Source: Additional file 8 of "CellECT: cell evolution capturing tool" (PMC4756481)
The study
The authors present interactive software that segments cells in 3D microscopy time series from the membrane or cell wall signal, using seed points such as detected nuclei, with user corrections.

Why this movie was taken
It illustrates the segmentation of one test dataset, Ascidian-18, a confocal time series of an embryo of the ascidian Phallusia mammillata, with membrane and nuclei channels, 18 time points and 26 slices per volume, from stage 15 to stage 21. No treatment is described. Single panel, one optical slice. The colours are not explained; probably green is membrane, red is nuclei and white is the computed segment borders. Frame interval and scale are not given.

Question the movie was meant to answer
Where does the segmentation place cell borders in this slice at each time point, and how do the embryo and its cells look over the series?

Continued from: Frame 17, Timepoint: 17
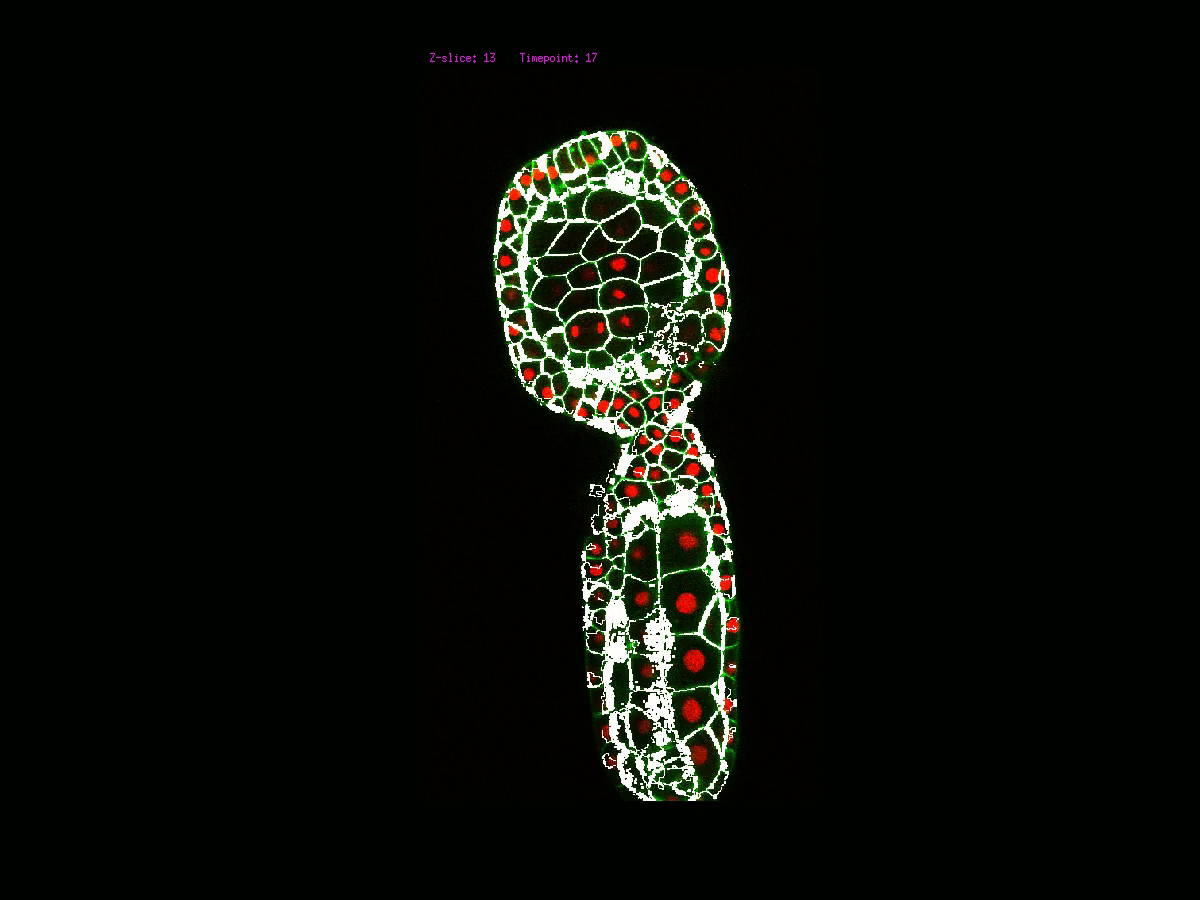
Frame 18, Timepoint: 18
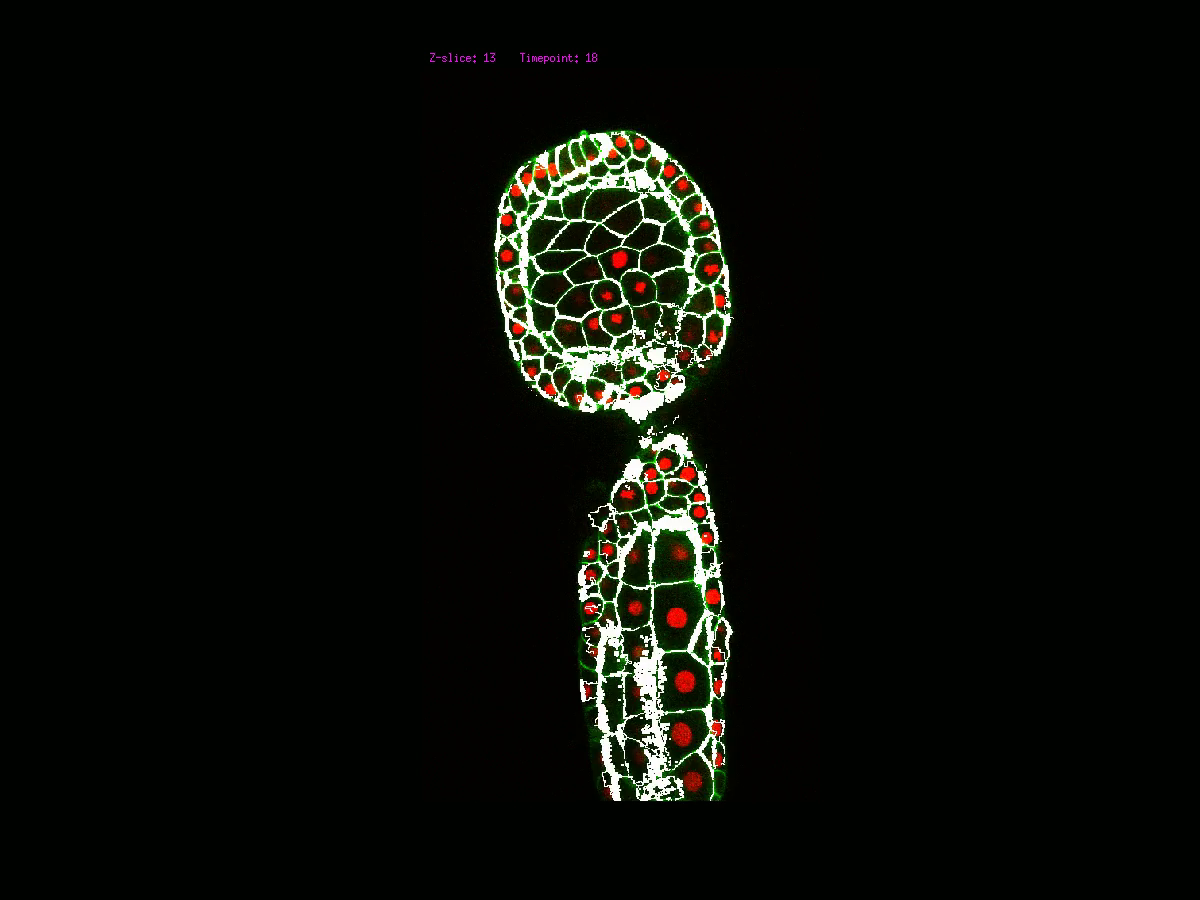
The division wave in the probable endoderm has moved forward another row. The rearmost cells, one of which was in anaphase, give way to a row of smaller cells. Just ahead, a single midline cell is replaced by two rounded cells side by side with a new border between them, so its bright, compact chromatin at timepoint 17 did mark mitosis. The next cell forward has a single enlarged, bright nucleus and may follow. Division also continues near the surface: at the tail base, a cell with a round nucleus now holds irregular, condensed chromatin.

At the neck, the bridge of small cells has left the plane and a dark gap separates trunk from tail. The other slices at this timepoint show an unbroken neck on one side of this plane and a widening gap on the other, so this is a groove in a continuous embryo. In *Ciona* the trunk–tail notch is ventral (PMC1934933), so this slice probably lies on the ventral side of the tail, which favours endodermal strand over nerve cord for its midline cells.

The five muscle nuclei spread another 7% or so without dividing, so elongation by stretching continues to the series' end, near stage 21. The notochord shows only as faint crosswise edges beside the muscle in this slice, but slices on the unbroken-neck side show it as a single-file stack of thin discs between two muscle bands, so its intercalation is complete there.

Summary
This *Phallusia* embryo changes from a compact neurula into a tailbud by combining patterned division with cell reshaping. At timepoint 1, small epidermal cells surround large, bilaterally paired internal cells. A division wave then passes through the midline cells from rear to front, probably in endoderm, and reaches the front trunk at timepoints 9–12. The tail begins to emerge by timepoint 7 and is set off from the trunk by timepoint 10. A second round, at timepoints 9–12, adds daughters end to end in the tail midline, probably endodermal strand. Trunk-base cells divide at timepoints 12–14, and another forward-moving round occupies the rear trunk at timepoints 16–18.

Large flank cells, probably postmitotic muscle, form a long file by timepoint 12. Their nuclei then spread apart without visible division, so later tail growth relies at least partly on cell stretching. In ascidians the notochord normally drives much of this elongation. This slice only grazes it, as fine crosswise membranes from about timepoints 13–14 that the computed borders bury; other slices at timepoint 18 show it fully stacked in single file between the muscle bands. Bending or rolling brings different tissues into the plane, and the gap at timepoint 18 is a groove in a continuous embryo, probably ventral.

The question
The movie answers it partly. Computed borders follow most membranes of the large internal cells and much of the epidermis, clearly at timepoints 1 and 7 and in the trunk at timepoints 16 and 18. They are ragged, thick or solid along the flanks at timepoints 1 and 7, inside the tail at timepoints 12, 16 and 18, and at the neck at timepoint 18. The same slice without computed borders shows crowded or obliquely cut membranes under these patches, and the edges of the thin notochord discs under the tail strip. Where other slices cut the discs squarely, the segmentation separates many of them. The embryo's change from oval to trunk and tail is clear. Accuracy still cannot be scored without a reference, and one slice cannot follow every cell; the tail reaches the image edge from timepoint 17.

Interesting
1. Repeated rear-to-front division in the probable endoderm could reflect a graded cell-cycle timer or a regional signal. I am confident of the order in this slice, but not of the tissue or cause. Lineage tracking with a cell-cycle reporter, then local Cdc25 or signalling perturbation, would test it.

2. In several pairs, the cell on the same image side divides first. This could be real left–right asymmetry, tilt or chance; confidence is low, and image left may not be the embryo's left. Mitotic timing in full volumes of many oriented embryos would decide.

3. Probable muscle nuclei separate by about 14% over timepoints 14–16, then about 7% per timepoint, without mitosis. Spreading is clear, but tilt could contribute. Stretching by the notochord is plausible, but in *Ciona* muscle cells carry polarized protrusions and are needed to complete tail extension (PMC1934933). A muscle marker, 3D cell measurements and blocking notochord intercalation would test whether muscle can elongate alone.

